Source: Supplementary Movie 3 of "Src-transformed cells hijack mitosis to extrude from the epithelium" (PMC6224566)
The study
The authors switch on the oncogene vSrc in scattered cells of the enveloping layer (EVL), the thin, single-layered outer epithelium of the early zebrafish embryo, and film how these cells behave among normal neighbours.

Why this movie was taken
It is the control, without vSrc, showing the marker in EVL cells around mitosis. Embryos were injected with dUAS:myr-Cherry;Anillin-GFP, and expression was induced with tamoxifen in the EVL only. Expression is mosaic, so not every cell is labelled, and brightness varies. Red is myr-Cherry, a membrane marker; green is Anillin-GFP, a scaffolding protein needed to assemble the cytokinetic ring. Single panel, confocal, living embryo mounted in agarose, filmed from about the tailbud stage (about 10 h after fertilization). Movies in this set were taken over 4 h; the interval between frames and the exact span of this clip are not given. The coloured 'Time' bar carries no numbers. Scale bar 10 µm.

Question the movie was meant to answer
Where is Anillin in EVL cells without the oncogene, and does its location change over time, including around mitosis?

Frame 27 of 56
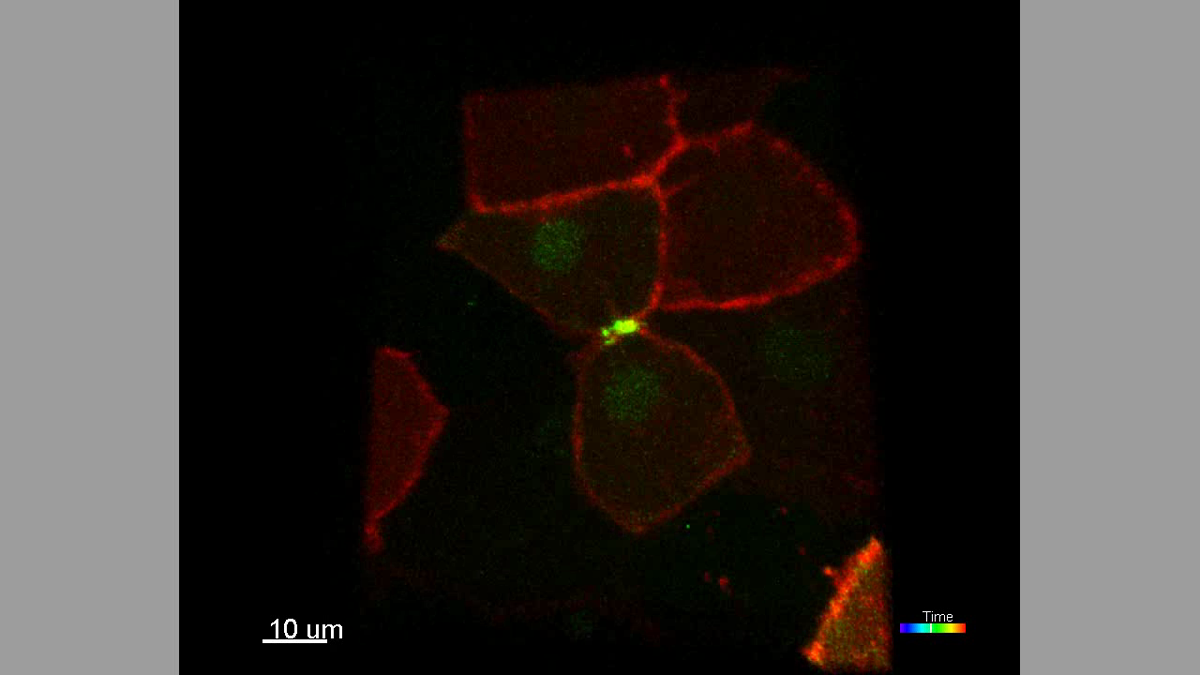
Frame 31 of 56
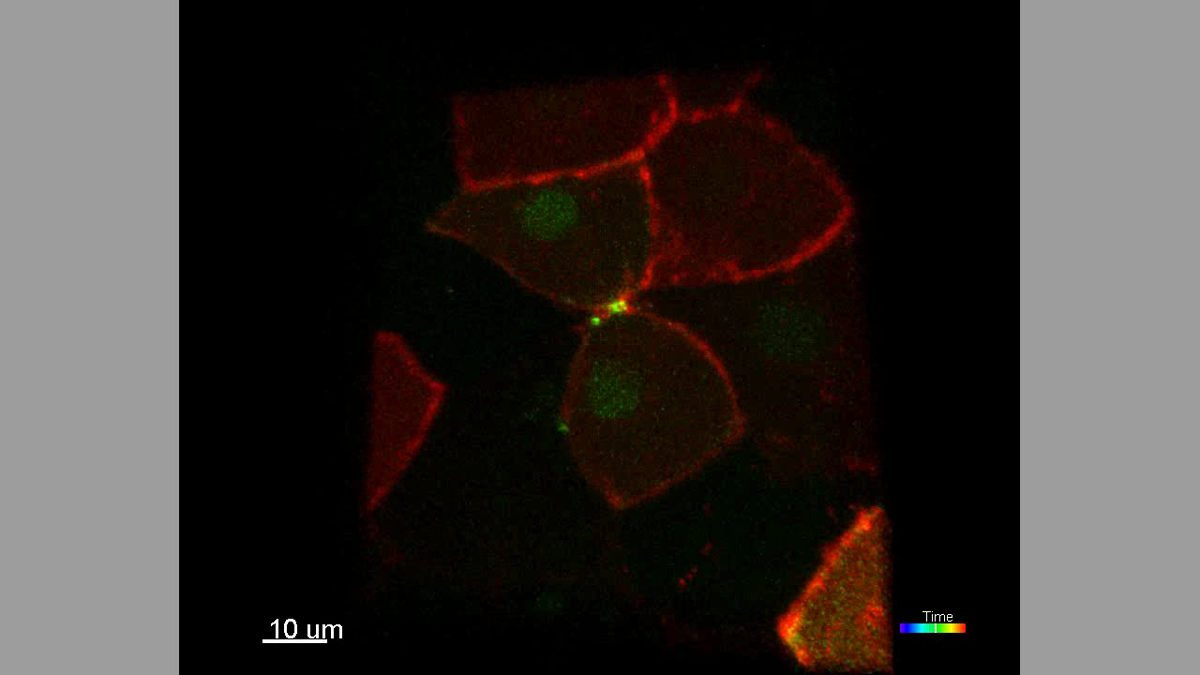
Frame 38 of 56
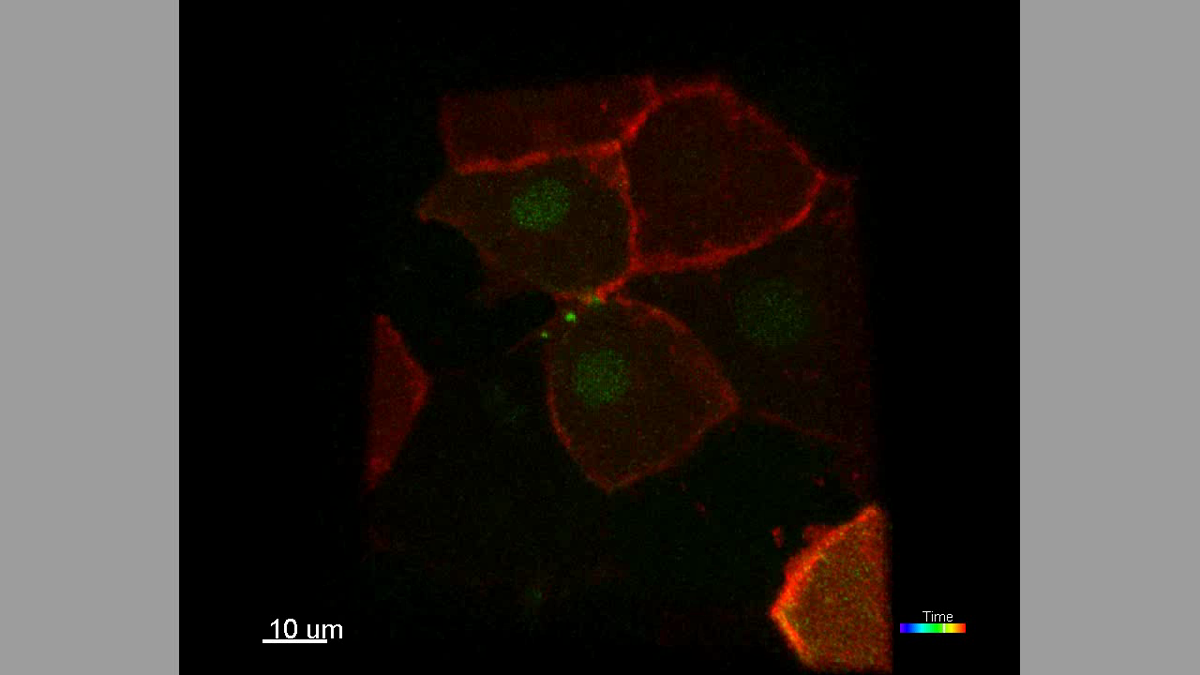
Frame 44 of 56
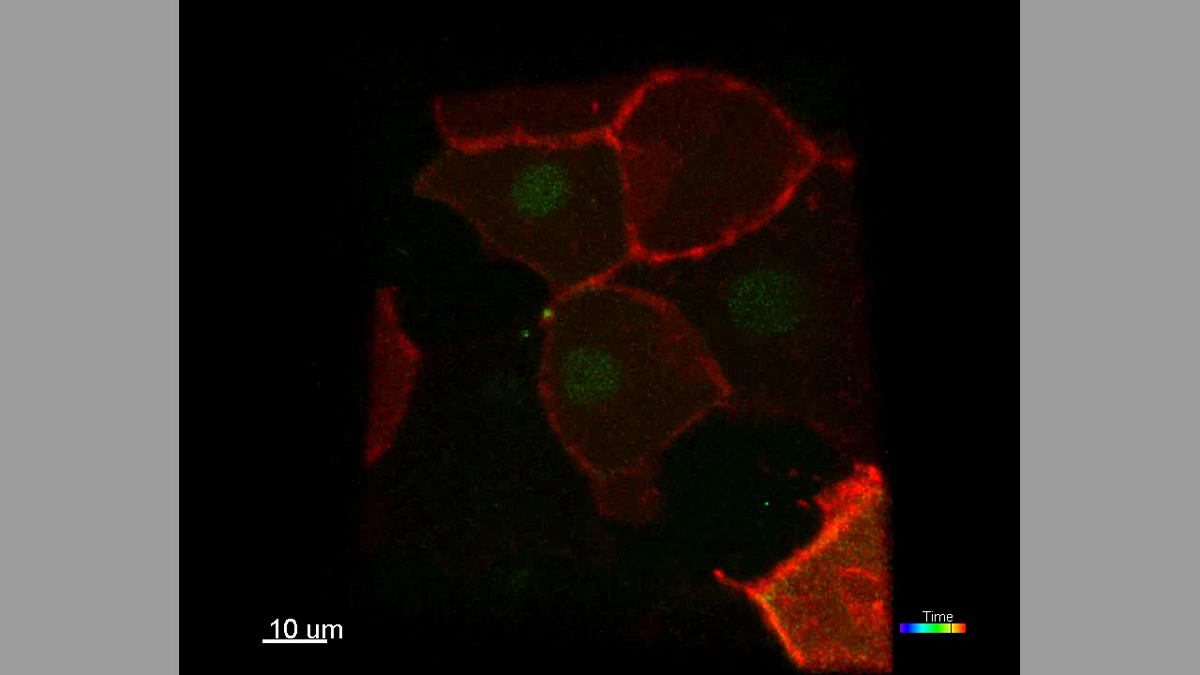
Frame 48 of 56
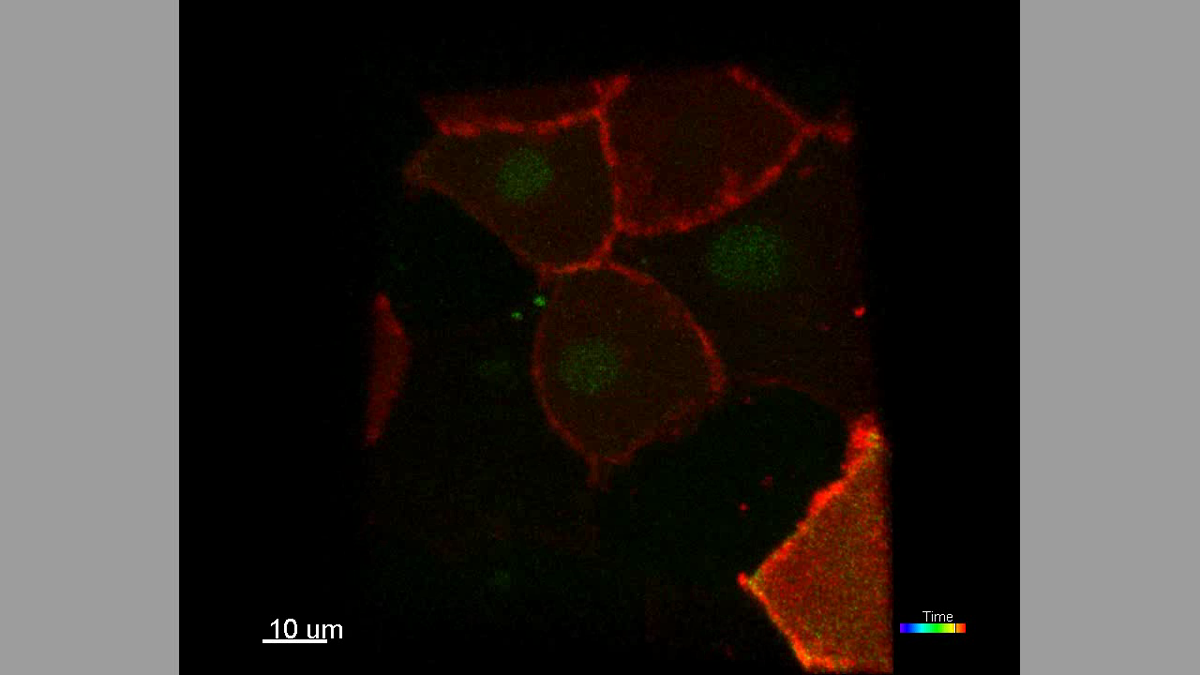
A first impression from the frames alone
The Anillin ring remnant breaks into independent pieces, and one ends up within a neighbour's outline. Seen: the compact bridge patch yields at least two Anillin-GFP spots by frames 27-29, with a faint possible precursor beside the bridge at frame 23. The pair leaves the daughters' contact around frame 46. At 48-49 the smaller spot jumps away from the larger, to the edge of a faint Anillin-positive nucleus, while the larger stays by the lower daughter's flank. Known: midbody remnants can be released and engulfed by other cells, usually as one compact body. Inference: an EVL division may shed several Anillin fragments with different fates, one perhaps taken up by a non-sister cell. Alternatives are a spot above or below the neighbour, or aggregates of the overexpressed fusion.

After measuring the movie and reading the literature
Division leftovers scatter across two neighbouring cells' outlines
In the one division filmed, small pieces of the dividing skin cell's ring pinched off the bridge between the two daughters of a zebrafish embryo cell and hopped away, and two spots, one of them followed all the way from the bridge, ended within the outlines of two different cells that had not divided, although the film cannot show whether they were inside those cells.

What cannot be tested comes first. These movies give no depth, no midbody-core, phagosome or lysosome marker, and no second division: 0 of 2 other Anillin movies showed one in the sampled frames. Everything below is one division, seen in projection.

When this control EVL cell divides, its Anillin ring closes to a bright patch between the daughters. At frame 28 two beads separate at the outer end, and at 29 the remnant, a large bead (A) and a small bead (B) are distinct. The patch does not simply fall apart: most of its signal fades in place by about frame 37, and the beads carry a minor part. A later leaves the daughters' membrane and sits just outside the lower daughter's flank.

B is restless. It ran down the flank until it was 17.6 µm from A at frame 31, came back 12.8 µm in one frame, and stayed near A for some 15 frames. At 48-49 it jumped 10 µm and then stayed beside the faint nucleus of the lower-left neighbour for all 8 remaining frames. Three of its 28 steps exceed 5 µm, and none of A's do. Steps are relative to the daughter's nucleus, so drift is not the cause. The first reader missed the earlier round trip.

A third spot was also missed. The faint spot beside the bridge at frame 23 disappears, and at 24 a punctum (C) appears in the dark upper-left neighbour. The detector found none there in 23 of 23 earlier frames and one in 28 of 33 later frames. A faint membrane line separates this cell from B's. C's origin is inferred: the step is 20 µm, and C is dim and wanders.

Are the pieces inside? Not shown. Resting by a nucleus after sudden runs suits intracellular transport. Against it, B's out-and-back trip suits a loose or tethered extracellular piece, and A, the larger bead, never clearly entered a neighbour. I put B inside at about 0.5, and B and C in different cells at about 0.3.

The paper displays the dispersed dots, unmarked, in Supplementary Fig. 3A, and says only that Anillin behaved as known. The ingredients are known: Anillin tubules extruded from bridges, longer when Anillin is overexpressed as it may be here; Anillin shed from fly midbody rings; remnants engulfed by non-sister cells in culture (abstracts); EVL cells acting as phagocytes. What remains new is one live case of ring pieces lying over two different non-sister cells. Depth stacks, a midbody-core marker and Anillin tagged at its own locus would decide.

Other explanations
(1) Pieces lie outside the cells, on the apical surface or in the space under the EVL, and only project onto the neighbours: about 0.35. For: B's return trip in frames 29-33 follows the outer edge of the daughter's flank; no z data. Against: B then holds a juxtanuclear position for 8 of 8 frames.

(2) Aggregates of overexpressed Anillin-GFP instead of ring material: 0.1 for origin. For: Movie 9 shows an Anillin-positive cell ending as many scattered green specks; Anillin overexpression lengthens bridge tubules in HeLa cells, so shedding may be exaggerated even if real. Against: both beads visibly separate from the bridge.

(3) Spots made by the neighbours themselves (at least the lower one faintly expresses Anillin-GFP): 0.1 for B, 0.3 for C. Against: B is tracked from the bridge; C appears in the frame after the bridge-side spot vanishes, after 23 of 23 empty frames.

(4) Noise, compression, drift or identity swap: below 0.05 for A and B, about 0.15 for the identity of C. A and B persist 29 frames and B's jumps remain after subtracting the daughter nucleus's movement. Single-frame hot pixels occur (frame 1) but do not persist.

(5) B held in a thin daughter protrusion or on a tether: 0.15, compatible with later uptake and explaining the out-and-back trip. No red tether is visible at frame 49.

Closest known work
NEAREST OPENED: PMC3909275 (opened, passages): in HeLa, 1-3 anillin-septin tubules are extruded from each elongating bridge and are longer when Anillin is overexpressed. Same: several Anillin pieces from one bridge. Differs: those tubules are transient and resorbed by a daughter, not shed.
PMC7575755 (opened, passages; review citing El-Amine 2013): Anillin and septin are shed from the nascent midbody ring in Drosophila S2 cells. Same: shedding of Anillin material at the same stage. Differs: cultured cells, no neighbour followed.
PMC13522565 (opened, passages): zebrafish EVL engulfs apoptotic cells. Differs: cargo.
PMC8034978 (opened, passages): zebrafish EVL bridges and abscission; returned passages do not follow the remnant's fate.
PMC7873843 (opened, passages): MDCK midbody remnant and the primary cilium; different fate.
Not opened (abstract only): PMC7994562, secreted midbody remnants engulfed by non-sister cells; PMC6639393, extracellular midbodies internalized by a phagocytosis-like process; PMC5087666, C. elegans midbodies released and phagocytosed.
LEFT AS NEW: one live epithelial division whose shed Anillin pieces come to lie over two different non-sister cells.

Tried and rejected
Drift as the cause of B's jumps: subtracted the lower daughter's nucleus; 12.8 and 10.1 µm steps remain. Punctum C present before the division: not found in 23 of 23 earlier frames with the detector that finds it at 24; weak earlier peaks in a wider box sit on the daughter's cortex. The idea that the spots hold most of the ring: rejected, most of the patch fades in place. A second division in Movies 4 and 9: none in sampled frames. A weak spot at the inner end of the contact in frames 41-49 was not followed and is not claimed. A first scale-bar script picked up grey side panels and was redone.

